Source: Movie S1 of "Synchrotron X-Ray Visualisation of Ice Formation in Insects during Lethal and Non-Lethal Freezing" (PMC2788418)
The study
The authors cool intact fruit fly larvae in a synchrotron X-ray beam and film them as their body water freezes. They compare diapausing third-instar Chymomyza amoena, known to survive internal ice, with non-diapausing C. amoena and Drosophila melanogaster, which do not.

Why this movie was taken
It shows one diapausing C. amoena larva, hung from a thermocouple in an air-filled chamber cooled from 0°C at 0.5°C per min; it froze at -3.3°C. Left: the phase-contrast X-ray image, a 2D projection through the whole body, with no stain or contrast agent; air-filled tracheae are clearly visible by this method, but many soft tissues cannot be told apart. Right: a subtraction image, in which white marks differences between one frame and the next, from ice formation or from movement of the larva. Images were captured at 3.3 Hz; the movie plays at 9 frames per second, about 3 times real speed. No clock or scale bar is visible in the frames supplied.

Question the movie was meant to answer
What changes can be seen inside and in the outline of an intact larva as it freezes, where, and over what time?

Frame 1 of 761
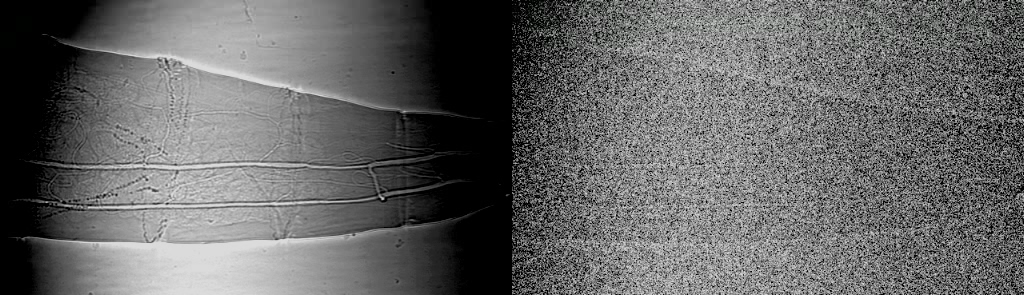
The larva is a fluid-filled sac: a flexible cuticle encloses hemolymph that bathes gut, fat body and muscle directly, so much of its freezable water lies outside cells in one connected compartment. Those soft tissues absorb X-rays almost alike and blend into grey, whereas air makes the tracheal system stand out. Two main trunks run lengthwise, joined by a cross-connection near the narrower end, and send fine branches to the tissues for gas exchange. Puckered bands across the body mark segment boundaries, and the oblique dotted rows are probably mineral concretions in Malpighian tubules.

Cooling will test how this body accommodates ice. In freeze-tolerant insects generally, ice grows in the extracellular fluid, concentrates the remaining solutes and draws water out of cells; water also expands by about 9% on freezing, which could stretch the cuticle. Diapausing larvae of this genus accumulate protective solutes such as proline, though nothing here shows them.

At this moment the larva appears unfrozen and still: the trunks are continuous and air-filled, the outline is smooth, and the subtraction image holds mostly noise, with only faint traces of body edges and trunks and no ice front. If already below its melting point, its body water is supercooled, but no temperature is displayed.

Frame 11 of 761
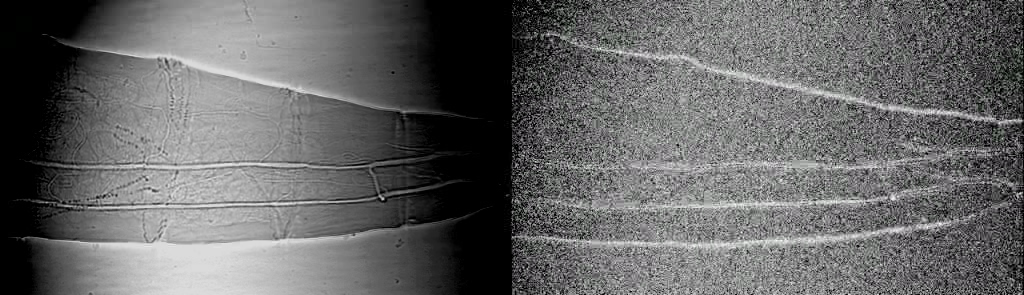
The larva is still unfrozen, and over these roughly 3 seconds it appears to shift very slightly as a whole. The subtraction image goes from noise to clear traces along both sides of the cuticle and both tracheal trunks, strengthening together. These lengthwise structures light up while the segment bands running across the body hardly do, so the displacement is mainly crosswise, too small to see in the X-ray image itself.

Ice spreading through the hemolymph should disturb the tissue between these edges, probably as an advancing front, but that area remains noise. The trunks keep their air, calibre and cross-connection.

A weak muscle contraction could cause the shift, since a supercooled larva is still liquid inside and cold slows muscle without necessarily silencing it. Passive swinging on the thermocouple or drift of its mount fits equally well. Slight swelling is less likely, because the trunks register along with the cuticle, but these frames cannot exclude it.

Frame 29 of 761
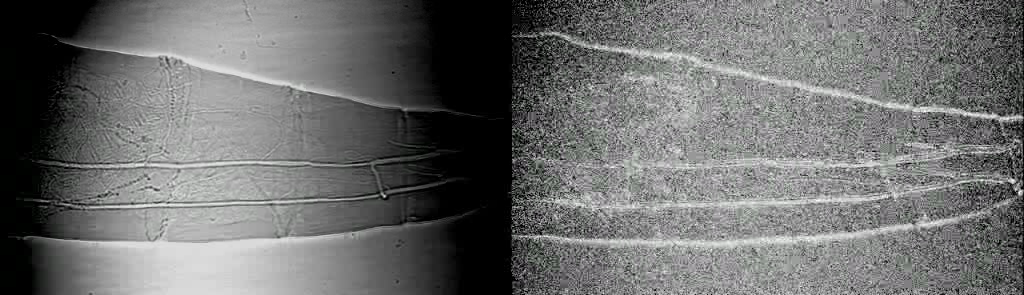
The larva has begun to freeze. Ice is spreading through its body water from the wide end toward the narrow end. Within about 2 seconds of the last note, a faint patch of change appears inside the wide end, then becomes a ragged, oblique band that advances to about the nearest segment boundary over the next 3–4 seconds. It moves fastest at first, with its leading part on the side away from the tracheae. Tissue behind it partly quiets in the subtraction image but is left streakier in the X-ray image, as expected if crystals remain there.

The connected hemolymph is the likely path, although a projection cannot place the ice in depth or exclude gut fluid. The origin may lie outside the view. Slowing could reflect released latent heat or obstruction by tissue.

The tracheal trunks stay continuous and air-filled. Cuticle and trunks continue shifting, and the tracheal cross-connection now registers too, ahead of the front, so unfrozen regions also move; ice expansion displacing fluid or muscle contraction could explain this.

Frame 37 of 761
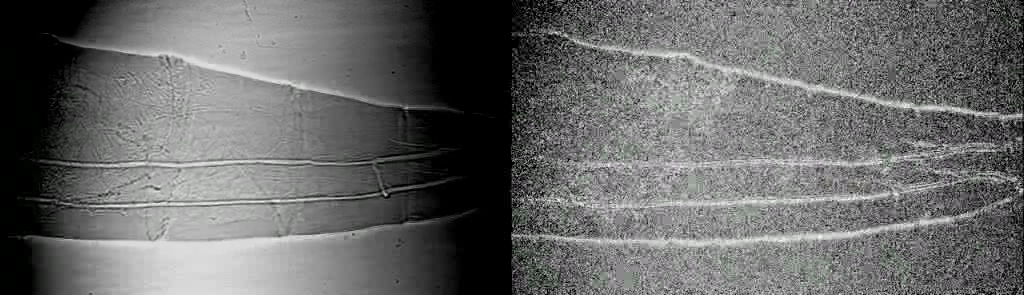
Ice continues to grow toward the narrow end, now more slowly. Over about 2.4 seconds its leading edge passes the first segment boundary on the side away from the tracheae and enters the next segment, where fine new streaks appear in the X-ray image. The subtraction signal there advances only a little and becomes more diffuse. The boundary is therefore no seal: insect segments are folds of body wall and muscle around one continuous hemocoel, so ice can follow the fluid past them.

The slower pace fits latent heat warming the remaining liquid toward its melting point, so growth becomes limited by heat loss to the surrounding air, though solute concentrating ahead of the crystals could also slow it. Behind the edge, the tissue stays streaked and weakly active, suggesting ice is still growing there or crystals are rearranging.

Cuticle and trunks keep shifting together, away from the tracheal side and a little toward the narrow end. The narrow end has now swung by about 2% of mid-body width since the start, twice as far as the wide end, so the body is pivoting or bending. Ice forcing hemolymph into the unfrozen half could do this, as could muscle or the mount. Any widening is at most about 1%, the trunks do not collapse, and the narrow half shows no internal ice signal.

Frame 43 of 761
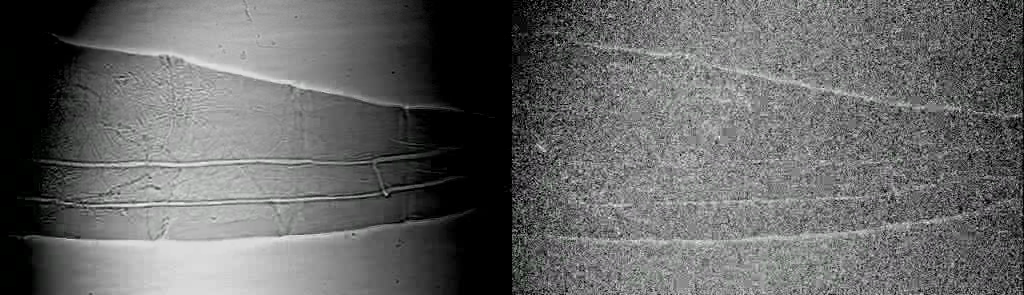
The larva has almost stopped shifting, and its ice is now growing slowly. Over about 1.8 seconds the subtraction traces of cuticle and tracheal trunks fade steadily along the whole body, leaving thin, broken lines. The internal signal shrinks to faint patches just past the first segment boundary, with little further advance. The X-ray image nevertheless shows denser, finer streaks around that boundary, so ice there has probably thickened or branched, more than its front has moved forward.

Movement and ice signal fading together would fit slower freezing displacing less fluid and tissue, with growth still probably paced by heat loss to the air. The body stays in its displaced position as it stills; damped swinging or muscle relaxation would be more likely to bring it back, though a change in how it hangs remains possible. Low subtraction signal means slow change, not completed freezing: the narrow half has no new streaks and appears still liquid. The trunks and their cross-connection remain air-filled, and the body has widened by at most about 1%, so it is so far accommodating this ice without gross deformation.

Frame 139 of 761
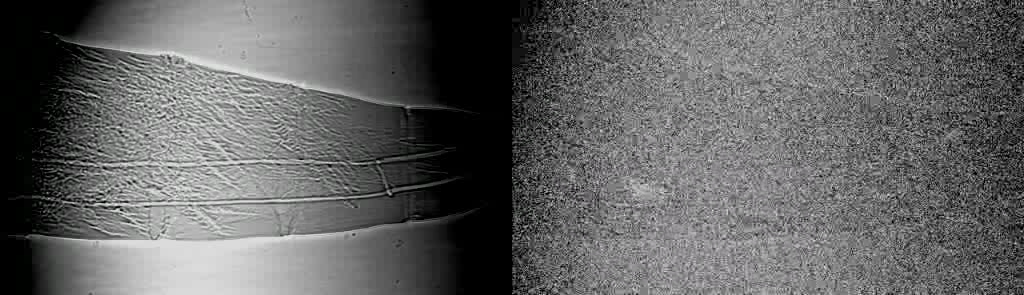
Ice has now spread through most of the visible body, at a much slower pace. Over about 29 seconds, streaks advance from the first segment boundary, past the second and on to the tracheal cross-connection, mostly as oblique lines coarsening behind the leading edge. Parts of the narrow end, and of the strip between the lower trachea and the cuticle, stay smoother, so they may still be liquid or hold less ice. This pace fits growth limited by heat loss and concentrating solutes.

From about 8 seconds in, compact patches flash well behind the edge, perhaps late-freezing pockets or rearranging crystals; whether any cells are freezing inside cannot be told. About 13 seconds in, a single subtraction image lights up much of the iced tissue to its leading edge, along with the cuticle and trunks of the narrow half. The edge and the cross-connection step forward only about as far as the surrounding slow pace would carry them in 3 seconds, so skipped images summing slow growth probably explain it, though a real burst of freezing is possible.

The cross-connection is carried toward the narrow end by about 2% of body width, farther than the cuticle beside it, so growing ice probably pushes soft tissue along. The trunks remain continuous. The body is now roughly 1% wider than before freezing, only just detectable.

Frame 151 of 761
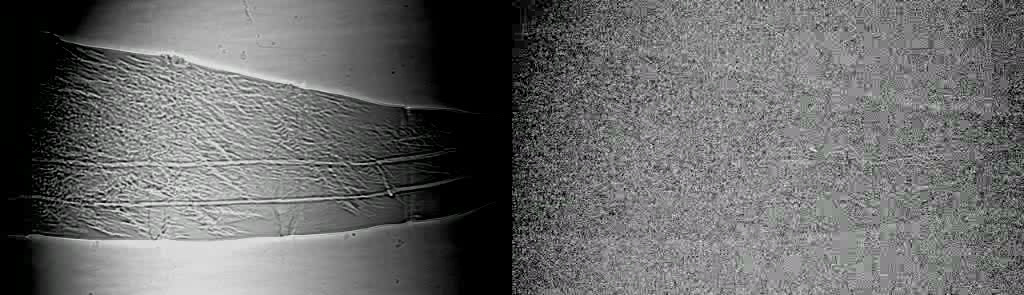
Ice keeps creeping into the narrow end. Over about 3.6 seconds, fine oblique streaks fill more of the previously smooth tissue between the upper trachea and the cuticle, near the tracheal cross-connection. The smoother strip beside the lower cuticle changes little.

Compact flashes now appear separately, some far behind the leading edge in the wide end and others along the lower trachea just short of the cross-connection, where one spot registers twice about 0.6 seconds apart. Local, abrupt change in tissue already crossed by ice suggests small volumes that stayed liquid and then froze. These could be enclosed fluid pockets or cells; intracellular freezing elsewhere can be this sudden, but sudden crystal rearrangement fits too, and a projection cannot settle it.

Faint traces of the upper trachea and cuticle return toward the narrow end, which is creeping back toward its starting position by a small fraction of a percent of body width. Ice filling that end could straighten it, though settling on the mount would look alike. The trunks remain continuous, and the body is about 1% wider than before freezing.

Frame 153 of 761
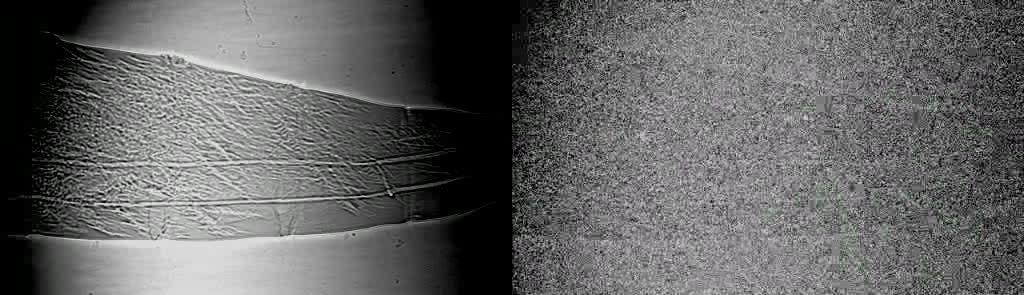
The larva did not visibly change over this roughly 0.6 seconds. Its ice streaks keep the same pattern and reach, the strip beside the lower cuticle stays smoother, and the trunks, cross-connection and outline hold their positions. Ice may still be growing, but too slowly to register between successive images, as expected if heat loss to the air and concentrating solutes limit it.

The compact flash beside the trachea just short of the cross-connection is gone, with no spread into neighbouring tissue; only faint specks show elsewhere. That brevity suits a small volume freezing abruptly or a crystal settling, rather than a new front. The faint tracheal and cuticle traces toward the narrow end have also faded into noise. This does not show that the narrow end has stopped creeping back, because so slow a drift would not register between successive images, and blocky video compression obscures that area.

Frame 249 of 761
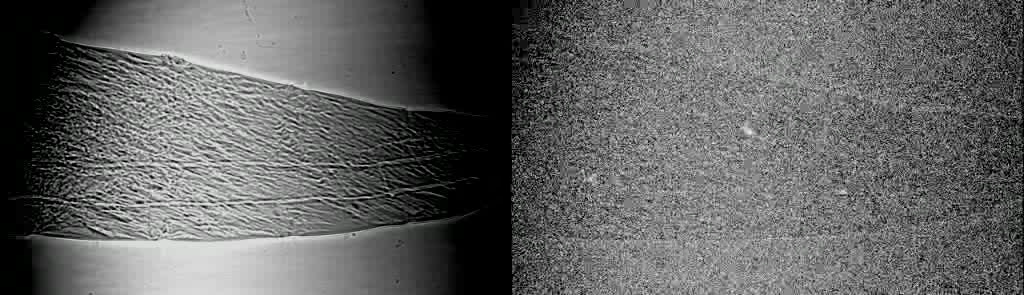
Ice has now reached nearly all the visible body, including the last smooth regions. Over about 29 seconds, oblique streaks thicken through the narrow end first, then close in on the middle of the strip between the lower trachea and the cuticle from both sides, near the second segment boundary. That strip was therefore a late-freezing region, not one kept free of ice. Most of this growth is too slow and diffuse to register in the subtraction image, and is probably paced by heat loss and by solutes concentrating in the shrinking liquid.

Abrupt events punctuate it. Patches flash in the wide end from about 6 seconds in; a much larger, star-shaped one appears at about 19 seconds in the late strip itself, beside tissue still smooth, and a large pair lies near the lower trachea in the wide half just before the end. The strip event favours trapped liquid freezing suddenly, though crystals shifting could explain others.

The main trunks remain traceable, the upper one broken up by texture and the cross-connection faint but in place. The body is now about 1.5% wider than before freezing, having swollen steadily here, while the narrow end keeps easing back toward its starting position.

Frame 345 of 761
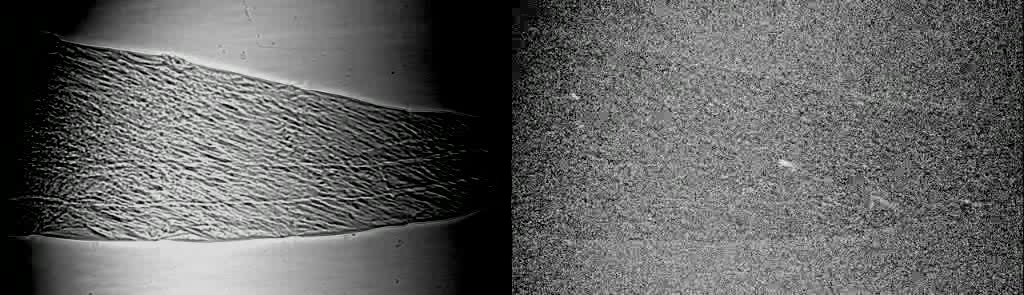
The larva's ice has stopped invading new territory, apart from closing the last smooth wedge beside the lower cuticle early on, and is now thickening in place. Over about 29 seconds the oblique streaks coarsen and gain contrast throughout the body, while no front crosses the subtraction image. Remaining liquid is probably freezing onto existing crystals as heat leaves, concentrating the solutes. That would continue drawing water from the cells, though shrinkage cannot be seen here.

The body confirms that ice is still being added: it widens from about 1.5% to about 2% over its unfrozen width, along nearly its whole visible length. Expansion of water on freezing is the simplest cause, though a change in cross-sectional shape could contribute.

Small abrupt events continue, without a sweep from one end to the other. Patches flash at both ends early on, then in the wide end and later near the lower trachea. In the wide half, some successive flashes step to neighbouring tissue over about 2 seconds. That suggests adjoining small volumes, either cells or liquid enclosed by ice, freezing in turn, although shifting crystals remain possible.

Ice texture now masks much of both tracheal trunks. Segments remain traceable, so this is no evidence of collapse, but continuous air filling can no longer be confirmed.

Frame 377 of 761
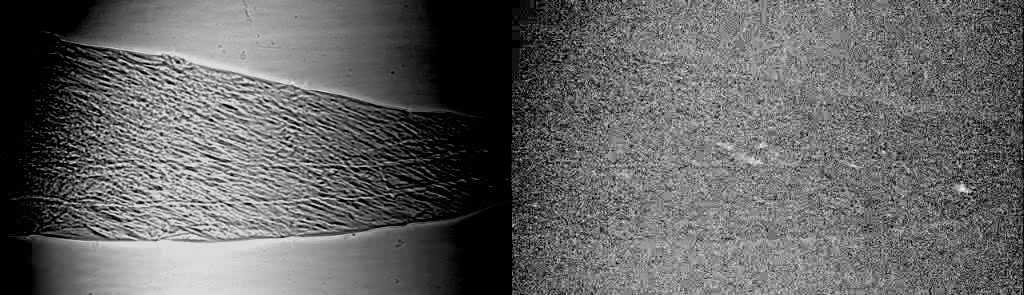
The larva's bulk ice framework is essentially settled, while small volumes of its tissue continue to change abruptly, one after another. Over about 10 seconds the oblique streaks show no clear change, yet compact flashes appear at most moments, with only brief gaps. They cluster in the narrow half near the lower trachea, with fewer in the middle and wide end, and no order that would suggest a front crossing the body. Near that trachea, neighbouring sites flash in succession for about 4 seconds, including the largest elongated flash.

That clustering lies close to tissue that ice filled late, so neighbouring pockets of residual liquid are probably freezing in turn. Several flashes are elongated along the streaks, which fits liquid trapped between crystals, but crystals slipping or cracking would follow the same grain. Cells freezing inside remain possible; this is usually lethal, but gut cells of one freeze-tolerant alpine cockroach survive it [PMC9860888], and cells cannot be identified here.

Steady cooling would lower the chamber by only about 0.08°C in this interval, so continued latent-heat loss is a likelier driver than new cooling. The body is now slightly over 2% wider than before freezing, though the gain within these seconds is at the limit of detection.

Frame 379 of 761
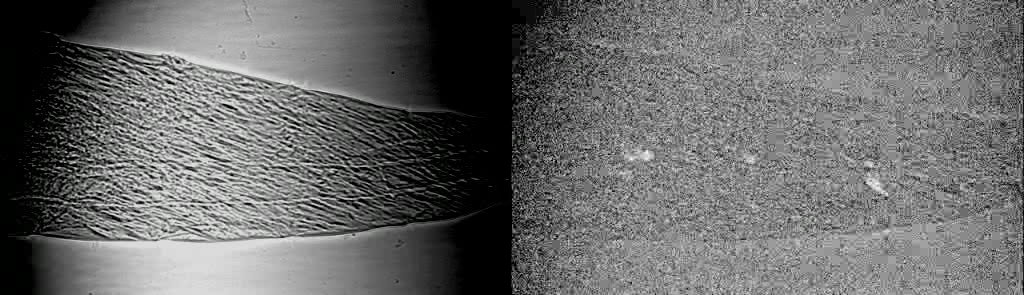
Small volumes of the larva's tissue keep changing abruptly within a settled ice framework. In about 0.6 seconds, the flash farthest into the narrow end disappears, while new ones appear nearer mid-body in the narrow half, in the wide half and, weakly, close to the lower cuticle. The X-ray image shows no matching change in the streaks, so each event probably involves little material.

Events this far apart, with quiet tissue between them, suggest that separate pockets are changing independently. Near mid-body, however, a small spot persists where the previous elongated flash ended, so one pocket may be finishing its change or setting off a close neighbour. The strongest new flash again lies along the ice grain, which suits residual liquid freezing between crystals, but equally a crystal slipping; freezing inside cells remains untested.

A very faint cuticle trace appears, too weak amid compression artefacts to establish body movement, and the outline holds its shape.

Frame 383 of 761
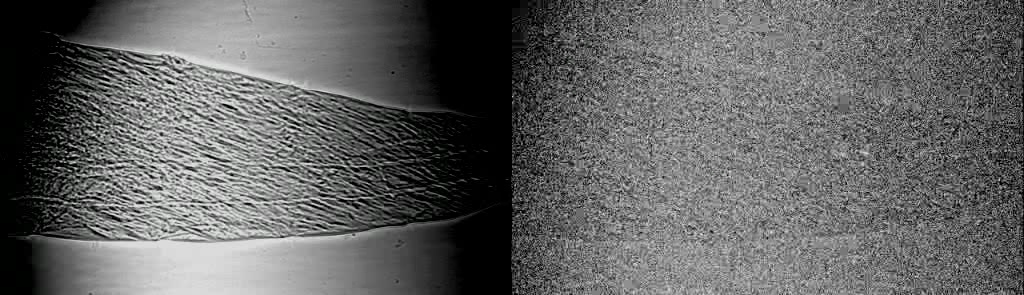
Abrupt changes in the larva's tissue briefly continue and then nearly cease over about 1.2 seconds. Early on, the flashes in the wide half vanish, while a new elongated one appears in the narrow half, right beside the strongest flash of the last moment and slightly toward the wide end, where a faint spot had shown about a second earlier. Another lies beside the lower trachea, stretched along its length. By the end only very faint marks remain near the first site, and none is clear elsewhere; stronger background noise there could hide weak events.

Successive change at adjacent sites modestly favours neighbours triggering one another, at least locally. Ice could pass through a narrow liquid gap or between adjoining cells, but one slipping crystal could also load the next. The flash along the trachea may mark liquid held against the airway, though the projection cannot establish contact.

The ice streaks and outline do not visibly change, so the lull probably separates small bursts and need not mean that freezing is complete.

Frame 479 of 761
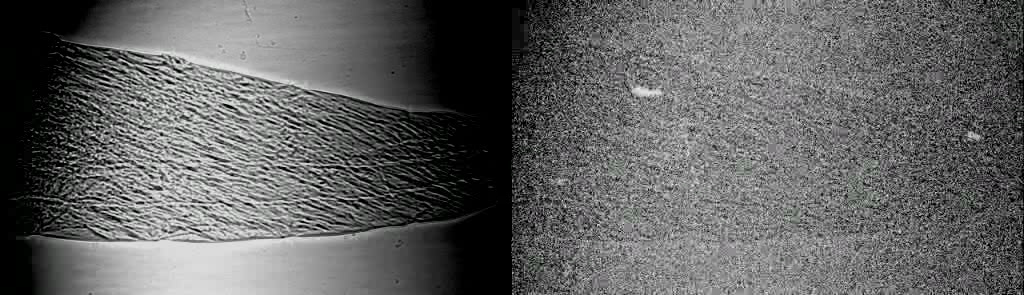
The larva's ice framework stays settled over these roughly 29 seconds, while small volumes of tissue still change abruptly in intermittent bursts. Flashes alternate with moments of almost none, which bears out that the last lull was only a pause. Early activity lies beside the lower trachea in the narrow half, where one large flash extends along the ice grain toward the wide end over about 1.2 seconds. Later flashes appear near mid-body, in the wide half, near the lower cuticle and at the narrow tip, so the earlier clustering near late-frozen tissue does not persist.

One site in the wide half, on the side away from the tracheae, flashes weakly and then about 10 seconds later as a larger patch stretched along the ice grain. A single pocket freezing once would not do this. Adjoining pockets or cells freezing in turn could, as could pockets overlapping in depth or a crystal slipping repeatedly.

Residual liquid probably remains throughout the body, shrinking as heat leaves. The body supports this: it widens further, from about 2.3% to about 2.7% over its unfrozen width, so water is still turning to ice although the streak pattern hardly changes.

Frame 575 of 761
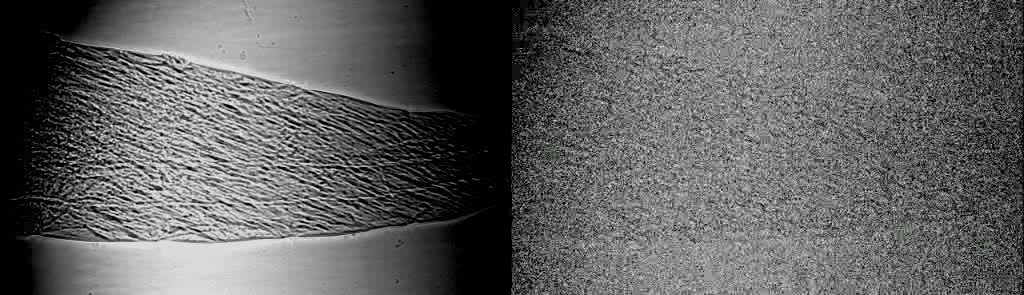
The larva's abrupt internal changes are becoming rarer, though they still come in bursts within a nearly static ice framework. Over about 29 seconds they occur about two-thirds as often as in the previous stretch of this length, and nearly all lie in the wide half. In the first 9 seconds several neighbouring sites there flash, and the wide-half site from the last note registers again, smaller. A shorter burst follows near mid-body and the lower trachea about 15–18 seconds in, after which almost none stands out from noise.

Activity at one site over about 15 seconds, rising and then fading, makes a single all-at-once freezing event there unlikely. Adjoining pockets or cells freezing in turn remain plausible, as does a crystal settling in steps.

The decline suggests that many pockets able to freeze abruptly have done so. It does not mean all water is solid: remaining liquid, concentrated by solutes, probably now freezes gradually. The body's widening is slowing too, to nearly 3% over its unfrozen width, as expected when less liquid is left to freeze. Neither this near-stillness nor the intact outline shows whether the larva's cells are alive.

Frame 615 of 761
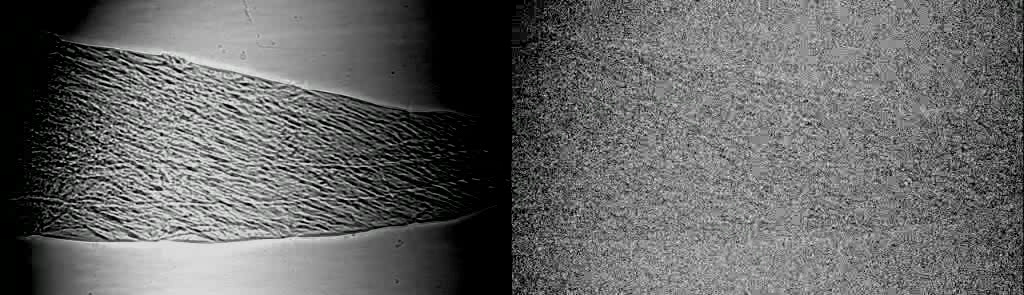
The larva's tissue resumes abrupt, local changes after a lull. Over about 12 seconds, small flashes begin in the narrow half. A stronger one then appears near mid-body on the lower-trachea side, and later ones are scattered through both halves before none stands out at the end.

Liquid able to change suddenly therefore probably persists minutes after ice crossed these regions, perhaps supercooled in pockets or cells until ice reaches it. The mid-body site flashes again, larger, about 2 seconds later, and in the narrow half neighbouring sites stay active intermittently over about 8 seconds. Such repeats fit adjoining pockets or cells freezing in turn, or stepwise crystal slip.

Most larger flashes lie along the ice grain, but one in the wide half is rounded, which suits a compact pocket or cell better than slip. The ice framework is unchanged, and the body, nearly 3% wider than before freezing, no longer widens measurably, so these events involve little new ice.

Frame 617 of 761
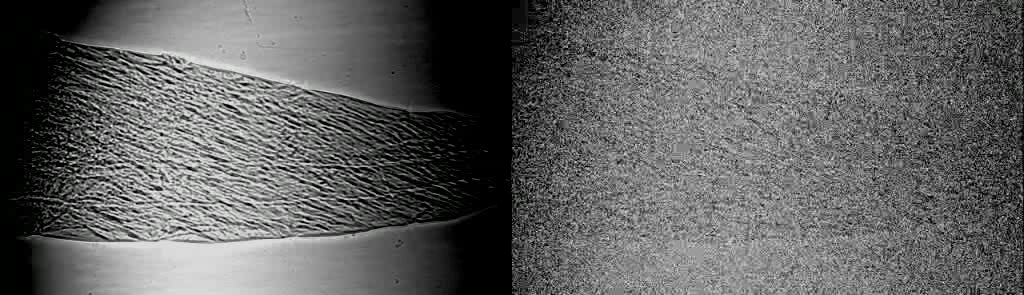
The larva did not visibly change over this roughly 0.6 seconds. Its ice streaks keep the same pattern and contrast from the wide end to the narrow tip, the cuticle outline holds its shape, and no compact flash stands out within the tissue. The subtraction image differs only in the grain of its noise, which changes over the surrounding air as much as over the body and so reports nothing about the larva.

This extends the quiet reached at the end of the last note, but earlier lulls of this kind were followed by new bursts, so it is no sign that freezing is complete. Any residual liquid is probably either freezing too gradually to register between successive images or waiting, supercooled, in pockets or cells that ice has not yet entered. Stronger noise could also hide a weak event.

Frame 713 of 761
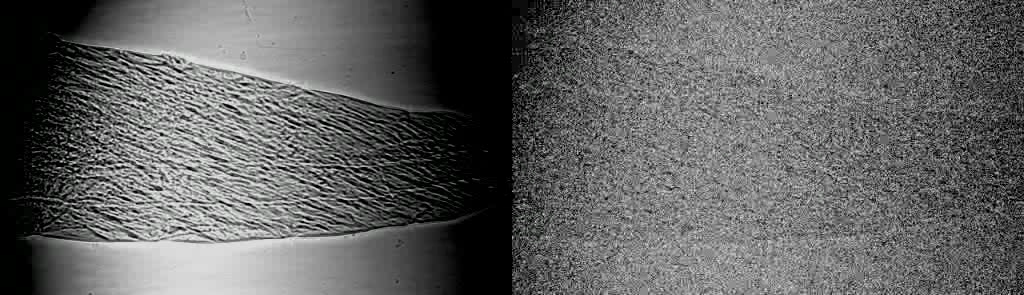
The larva stays almost unchanged over about 29 seconds, roughly three and a half minutes after ice first appeared. Its ice streaks keep their pattern and coarseness, and the only clear abrupt changes are small flashes at two sites in the wide half, about 10–12 seconds in.

Earlier stretches of this length held many more flashes in every part of the body, so abrupt freezing or crystal slip has become rare. Brief events could still have fallen between sampled images, and previous lulls ended in new bursts, so this does not show that freezing is complete. In freeze-tolerant insects generally, some concentrated liquid persists beside the ice and only a little more freezes with each small drop in temperature. The chamber should cool by about 0.24°C here, so any further growth is probably too gradual to register.

The body agrees: it remains about 3% wider than before freezing and gains at most about 0.1% here. The cuticle holds this stretched outline without visible rupture, which does not reveal whether the larva's cells have survived.

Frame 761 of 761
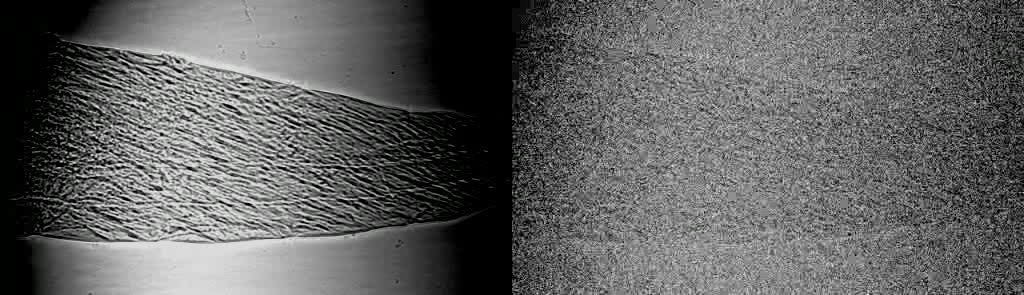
The larva ends the movie visibly unchanged, its body held in a settled ice framework about three and three-quarter minutes after freezing began. Over these last 14–15 seconds the streaks keep their pattern and coarseness, the cuticle keeps its outline, and no flash stands out clearly from the noise.

The quiet now spans roughly 30 seconds, which strengthens the case that abrupt freezing or crystal slip has become rare. Some concentrated liquid probably remains, in or around cells, with the chamber cooling only about 0.12°C here, too little to drive visible new growth.

Across the movie, then, the body has taken ice through nearly all its visible tissue and has swollen to about 3% more than its unfrozen width, with no visible rupture of the cuticle. The gain slowed steadily and has now levelled off, as expected if freezable water is running out at this temperature. Diapause protectants may help cells endure this, but neither they nor survival can be seen: stillness is expected of a frozen larva, alive or dead, and only thawing it would tell.

